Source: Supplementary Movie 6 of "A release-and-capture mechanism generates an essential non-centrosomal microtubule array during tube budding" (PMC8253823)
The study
The authors examine how microtubules are organised in epithelial cells of the embryonic salivary gland placode and in the surrounding epidermis, using fixed and live imaging, genetic perturbation and laser cutting of microtubules.

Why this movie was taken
It belongs to a set of laser-ablation movies made in different cells and positions. This one films a mitotic epidermal cell in a living embryo carrying Jupiter-GFP (green, a microtubule-binding protein that labels microtubules) and Patronin-RFP (magenta, a protein that binds microtubule minus-ends). A multiphoton laser (800 nm) is focused on a microtubule bundle within the mitotic spindle between frames 2 and 3 to sever it. Three panels show the same field; judging by the colours, left is Jupiter-GFP, middle Patronin-RFP, right the composite. Frames are 1.13 s apart, 25 frames, with a printed clock from 0 to 27.12 s. Scale is not given, and the cut site is not marked in the frames seen.

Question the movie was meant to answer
What, if anything, happens to the Jupiter-GFP and Patronin-RFP signals after a laser cut in the spindle, where and when?

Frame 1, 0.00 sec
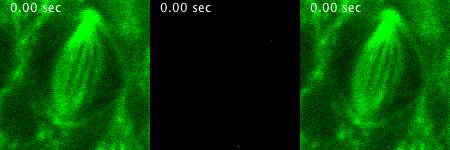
This epidermal cell is in mitosis and has rebuilt its microtubules into a bipolar spindle, with Jupiter-GFP marking the lattice as bundles that converge at two poles. In animal spindles generally, most minus-ends lie toward the poles, though many sit within the spindle body, while plus-ends point toward the chromosomes and midzone. Kinetochore fibres, overlapping interpolar bundles and motors keep the structure under force while its microtubules turn over within seconds to minutes. Patronin binds minus-ends and, in other Drosophila cells, shields them from kinesin-13 depolymerisation. A cut would create fresh plus-ends and minus-ends inside a bundle, so the test is whether the severed microtubules shrink or persist, and whether Patronin gathers at the new minus-ends.

Before the cut, the spindle is intact: separate fibres run through its body, and Jupiter-GFP is far denser in a wedge at one pole than at the other. That asymmetry probably reflects a spindle tilted through the focal plane rather than unequal poles. Without a chromosome marker, metaphase and early anaphase cannot be told apart. Patronin-RFP shows essentially no signal, even at the poles, so little is detectable here at this display setting, which does not prove absence. Neighbouring cells keep weaker, more diffuse Jupiter-GFP, concentrated in strands between darker areas.

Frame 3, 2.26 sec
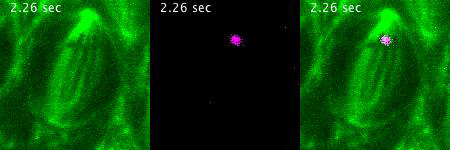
The laser has cut through the microtubule bundles just inside the densely labelled pole. One frame earlier, Jupiter-GFP ran continuously from the pole wedge into the fibres. Now a dark gap separates a shortened polar stub from fibres that start abruptly on the chromosome side. If polarity is typical, the stub carries new plus-ends and the detached fibres new minus-ends. Plus-ends made this way usually shrink within seconds in other spindles, which could help widen the gap, but local bleaching of GFP would look similar in a single frame. The spindle keeps its shape, so crosslinks and uncut fibres probably still hold it together.

A compact, intense Patronin-RFP spot appears in the gap, absent before the cut. Jupiter-GFP is no brighter there than around it, so broad-spectrum glow from damaged material fits poorly. In a companion control with the laser aimed where there were no microtubules, no such spot appeared. Rapid binding of Patronin to new minus-ends is therefore a serious candidate: the related protein CAMSAP1 gathers at laser-cut spindle minus-ends within seconds in mammalian cells (PMC5706958). Red-only damage fluorescence remains possible, because the spot is round rather than a row along the cut ends and the control's laser dose is unknown.

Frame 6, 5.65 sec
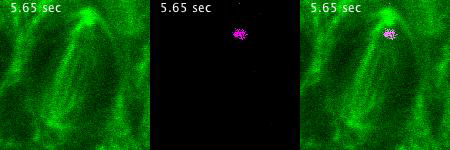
The spindle restores a continuous Jupiter-GFP bundle along one flank, bridging the dark gap to the pole within about a second, while the fibres on the cut side of its body fade over the next two frames. That speed fits three explanations: Jupiter-GFP rebinding to bleached but intact microtubules, neighbouring fibres swinging in, or motors reeling the severed fibres poleward. In mammalian spindles, dynein and NuMA pull new minus-ends in this way (PMC5706958). The earlier reading of a complete cut through this flank therefore now looks too strong.

The cut-side fibres have lost about half their Jupiter-GFP above the surrounding cytoplasm, and the polar wedge shrinks to a compact focus, as expected if severed microtubules depolymerise. The neighbouring cells hold nearly steady overall, though one patch beside the pole dims, so general bleaching explains little; a shift of the fibres out of focus is still possible.

The Patronin-RFP spot persists for over three seconds and moves toward the pole by about 5% of spindle length, while the pole's outer edge hardly moves. It does not spread into a row of fibre ends. Poleward-carried minus-ends could do this, but so could damaged material travelling with the spindle.

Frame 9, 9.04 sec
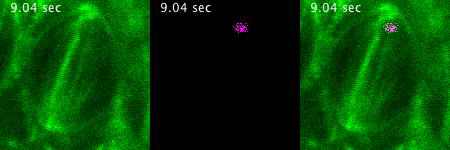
The spindle concentrates its visible microtubules into one narrow flank bundle, which sharpens over three seconds and now runs unbroken from pole to pole, while fibres through the body on the cut side keep fading. Surviving fibres may be zippering together under crosslinkers while severed ones depolymerise. Spindle rotation could equally bring one bundle into focus and take the others out. A bundle this persistent argues that much of this flank survived the cut or was quickly rejoined.

The two poles also move apart, by about 5% of spindle length, each outward in its own direction. Sliding of interpolar microtubules could do this, as could a changing tilt.

The Patronin-RFP spot moves outward, fastest at first, in step with the receding inner edge of the polar focus. It still gains slightly on the pole's outer edge, as expected of material carried poleward or of a shortening stub. It breaks into sparser speckle without extending along fibre ends. Fading damaged material would look like this, but so would a minus-end protein losing its sites: CAMSAP1 at cut minus-ends in mammalian spindles peaks at about 5–10 s and then declines (PMC5706958).

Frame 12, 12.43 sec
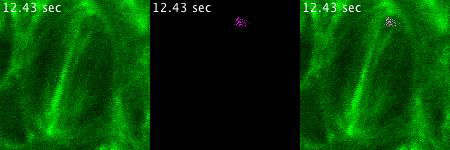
The spindle now shows two fibre strands near the cut pole instead of one. Beside the flank bundle, on the cut side, a second strand strengthens and by 12.43 s runs from just below the Patronin-RFP spot to join the bundle near mid-spindle. A faint trace was already present at 9.04 s, so earlier zippering into a single bundle was not the lasting outcome I implied. Regrowth from the pole could add fibres here, but a strand this long in about three seconds would probably outpace normal polymerisation. A surviving fibre splaying or rotating into focus fits better.

The bundle meanwhile weakens toward the cut pole and brightens toward the other, probably through tilt. The poles keep separating, by about another 5%, making the spindle roughly 17% longer than at the start. Both poles move outward while neighbouring cell structures do not part in the same way, so anaphase-like elongation by interpolar sliding is likely, though tilt could add to it.

The spot again gains on its pole and thins further without following the new strand. It could be a small, fading group of carried minus-ends or damaged material; sustained recruitment along cut ends is not seen.

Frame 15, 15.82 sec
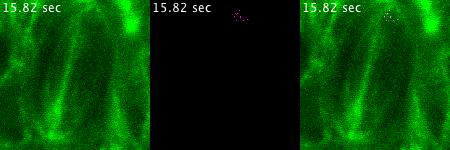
The spindle has become lopsided: Jupiter-GFP thickens into a wedge at the uncut pole, while the flank bundle grows fainter and more diffuse toward the cut one. Before ablation the denser pole was the one later cut, so the asymmetry has reversed. Loss of microtubules near the damage could produce this, but a spindle rocking through the focal plane fits at least as well. The uncut pole again moves outward, as elongation predicts; the cut pole's tip is passing out of the imaged area, so its fading says little about its microtubules and the full length can no longer be followed.

The second strand was not a stable fibre: it is no longer distinct within about a second. Depolymerisation over that length would be implausibly fast, so it probably left focus or merged with the bundle, which is broader on that side.

The Patronin-RFP spot keeps moving outward and thins to scattered specks, with no signal along the fibres. Lasting minus-end recruitment remains unsupported, whatever the first spot was.

In the neighbouring cell, a compact, intense Jupiter-GFP focus is now plain. This could be an organising centre gathering microtubules or moving into view; its distance from the cut gives no clear link to severing.

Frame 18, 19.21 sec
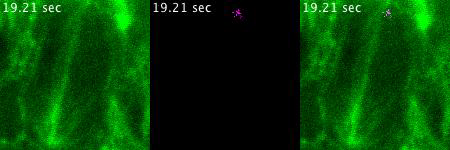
The spindle holds its lopsided form: the surviving flank bundle stays anchored at the uncut pole, where Jupiter-GFP remains densest, but blurs further over its half toward the cut pole. No sharp gap or retreating end appears, so gradual tilt, defocus or loss of a few microtubules fits better than a shrinking severed bundle. The cut-side fibres do not reform.

The uncut pole keeps moving outward, now by some 17% of the starting spindle length since before the cut. The Jupiter-GFP wedge in the adjacent cell, which lies level with it, shows almost no net movement along the spindle axis over the same time. Tissue drift therefore does not account for the pole's movement, and spindle elongation remains the best reading. The adjacent cell's bright focus persists, shifting toward the mitotic cell during the first two seconds; a link to severing remains unproven.

The Patronin-RFP spot does not fade steadily, as I implied: its specks fluctuate and by 19.21 s regroup into a brighter cluster. It still does not spread along fibres. A small Patronin cluster or lingering damaged material could each do this.

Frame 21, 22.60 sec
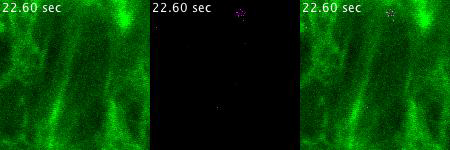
The spindle keeps its surviving flank bundle while its ends become hard to read. Jupiter-GFP blurs further toward the cut pole, whose tip already lies outside the imaged area. The uncut pole has now moved outward to the edge of that area, so its softening by 22.60 s, which leaves the brightest stretch slightly inward, partly reflects leaving view and cannot be taken as microtubule loss. The bundle itself shows no gap or retreating tip. At most a trace is present on the cut side.

Meanwhile, a thin Jupiter-GFP strand sharpens from the adjacent cell's wedge along the mitotic cell's border, without clearly reaching that cell's bright focus, which dims and shrinks after 20.34 s. A fainter strand also emerges beside the neighbour on the opposite side. Microtubule growth or bundling is possible, but changes on both flanks favour a shared focal or tissue movement.

The Patronin-RFP cluster thins, then partly regroups, staying on the cut-pole side. Isolated specks elsewhere do not recur in place, so they are probably noise; sustained minus-end recruitment remains unsupported.

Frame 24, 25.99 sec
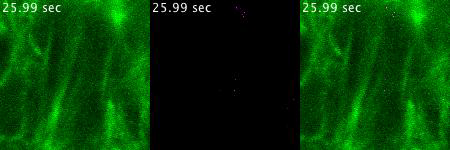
The surviving spindle bundle persists almost 26 s into the movie, still brightest toward the uncut pole. Its half toward the cut pole becomes slightly easier to follow by 25.99 s instead of fading further, which argues against ongoing depolymerisation from the cut. Beside it on the cut side, a thin strand strengthens frame by frame from about 23.7 s. It stays far weaker than the bundle; regrowth is possible, but so is a surviving fibre turning into focus.

The larger change is next door: the adjacent cell's thin Jupiter-GFP strand becomes traceable farther from its wedge and by 25.99 s curves up to the lower edge of that cell's bright focus, which shifts toward the mitotic cell. My last note had them separate; they may belong to one microtubule array, perhaps a second spindle, joined by growth or by entering focus. Strands in the opposite neighbour sharpen too, favouring a shared focal or tissue shift.

The Patronin-RFP cluster brightens briefly at 23.73 s, within its earlier flicker, then drops to a few specks on the cut-pole side. With no signal along any fibre, sustained minus-end recruitment remains unsupported.

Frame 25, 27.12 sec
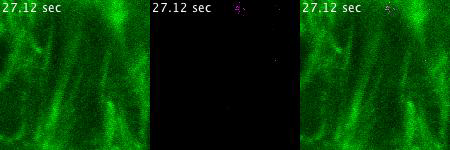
The spindle ends the movie with its flank bundle still in place, about 25 s after the cut and with no new gap or retreating end. The thin strand beside it on the cut side is at its clearest, the latest step in a rise over several frames. That makes it a real structure, though growth and a surviving fibre entering focus remain indistinguishable. The adjacent cell's strand no longer clearly reaches its bright focus, which has dimmed and spread, so my suggestion that they form one array is weaker.

The Patronin-RFP specks regroup on the cut-pole side, within their earlier flicker, and never line fibre ends.

Overall, the cut caused an abrupt local loss of Jupiter-GFP, quick restoration of continuity along one flank, and fading of cut-side fibres that did not robustly return. Severed microtubules probably depolymerised while crosslinked neighbours held the spindle together, and the spindle lengthened throughout; tilt and focus remain entangled with the fading. The immediate Patronin-RFP spot is compatible with brief recruitment to new minus-ends, since Jupiter-GFP did not brighten there and a control shot away from microtubules gave no spot. Red-only laser damage is not excluded, and no lasting enrichment along fibre ends followed.

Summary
This epidermal cell holds a bipolar spindle together through many dynamic microtubules. In other spindles, crosslinkers and motors share the load between bundles. At 0 s, Jupiter-GFP shows separate fibres converging on two poles, one much denser. By 2.26 s the laser opens a dark gap just inside that denser pole, and a compact Patronin-RFP spot appears there. Continuity along one flank returns about a second later. By 5.65 s the polar wedge has shrunk to a focus and the cut-side fibres have lost about half their signal; by 9.04 s one flank bundle dominates. A second strand appears around 12.43 s but does not last. Meanwhile the poles move apart, lengthening the spindle by about 17% by 12.43 s, after which first the cut pole and later the uncut pole reach the edge of view. The bundle blurs by 22.60 s yet persists to 27.12 s, beside a thin cut-side strand that builds from about 23.7 s. Severed microtubules probably depolymerised while uncut neighbours preserved the spindle's axis. Neighbouring cells keep most of their Jupiter-GFP, so general bleaching explains little, but tilt, focus and normal anaphase shortening of kinetochore fibres could contribute.

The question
This movie answers the question partly. Jupiter-GFP drops abruptly near the cut pole at 2.26 s, one flank is continuous again about a second later, and the other fibres fade by 5.65–9.04 s without robust return by 27.12 s. The frames do not fully separate severing and depolymerisation from local bleaching or movement out of focus. The Patronin-RFP channel is essentially empty at 0 s, gains its spot at 2.26 s, stays strong to about 6 s, and thins to fluctuating specks on the cut-pole side by 15.82–27.12 s. Jupiter-GFP does not brighten at the spot, the companion control shot away from microtubules gives none, and both other microtubule cuts in the set do. Brief Patronin recruitment to new minus-ends is therefore plausible; CAMSAP1 at cut mammalian spindle fibres also gathers within seconds and then declines (PMC5706958). It is not proven, because the spot is round, never spreads along fibre ends, and red-only damage fluorescence is not excluded with one control of unknown laser dose.

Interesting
First, one flank regained continuity within about a second, and the spot moved poleward faster than the pole itself. Bleached but intact microtubules could have rebound Jupiter, or motors could have reeled in cut fibres. I am confident of the timing but not the mechanism; faster volumetric imaging with labelled tubulin, plus a bleach-only control, could separate them.

Second, the poles moved apart at about 1.4% of the starting length per second while the spindle thinned to a bundle. Anaphase B is likely: cycle-12 embryo spindles elongate at about 0.08 µm/s from 10 µm, near 0.8% per second (PMC3080273), and there Patronin helps trigger elongation by restraining kinesin-13 at the poles (PMC5192431). The adjacent cell's wedge did not follow the uncut pole, so tissue drift is a poor explanation. Whether the cut changed the rate is unknown; a histone marker, centrosome tracking and uncut spindles would test it.

Third, a bright Jupiter-GFP focus came into view in the adjacent cell from about 12.43 s and later shifted toward the mitotic cell. It could be a mitotic centrosome or second spindle pole, or simply structure entering focus. The focus is clear; its identity and any link to the cut are uncertain. A centrosome marker, z-stacks and sham-irradiated controls would help.

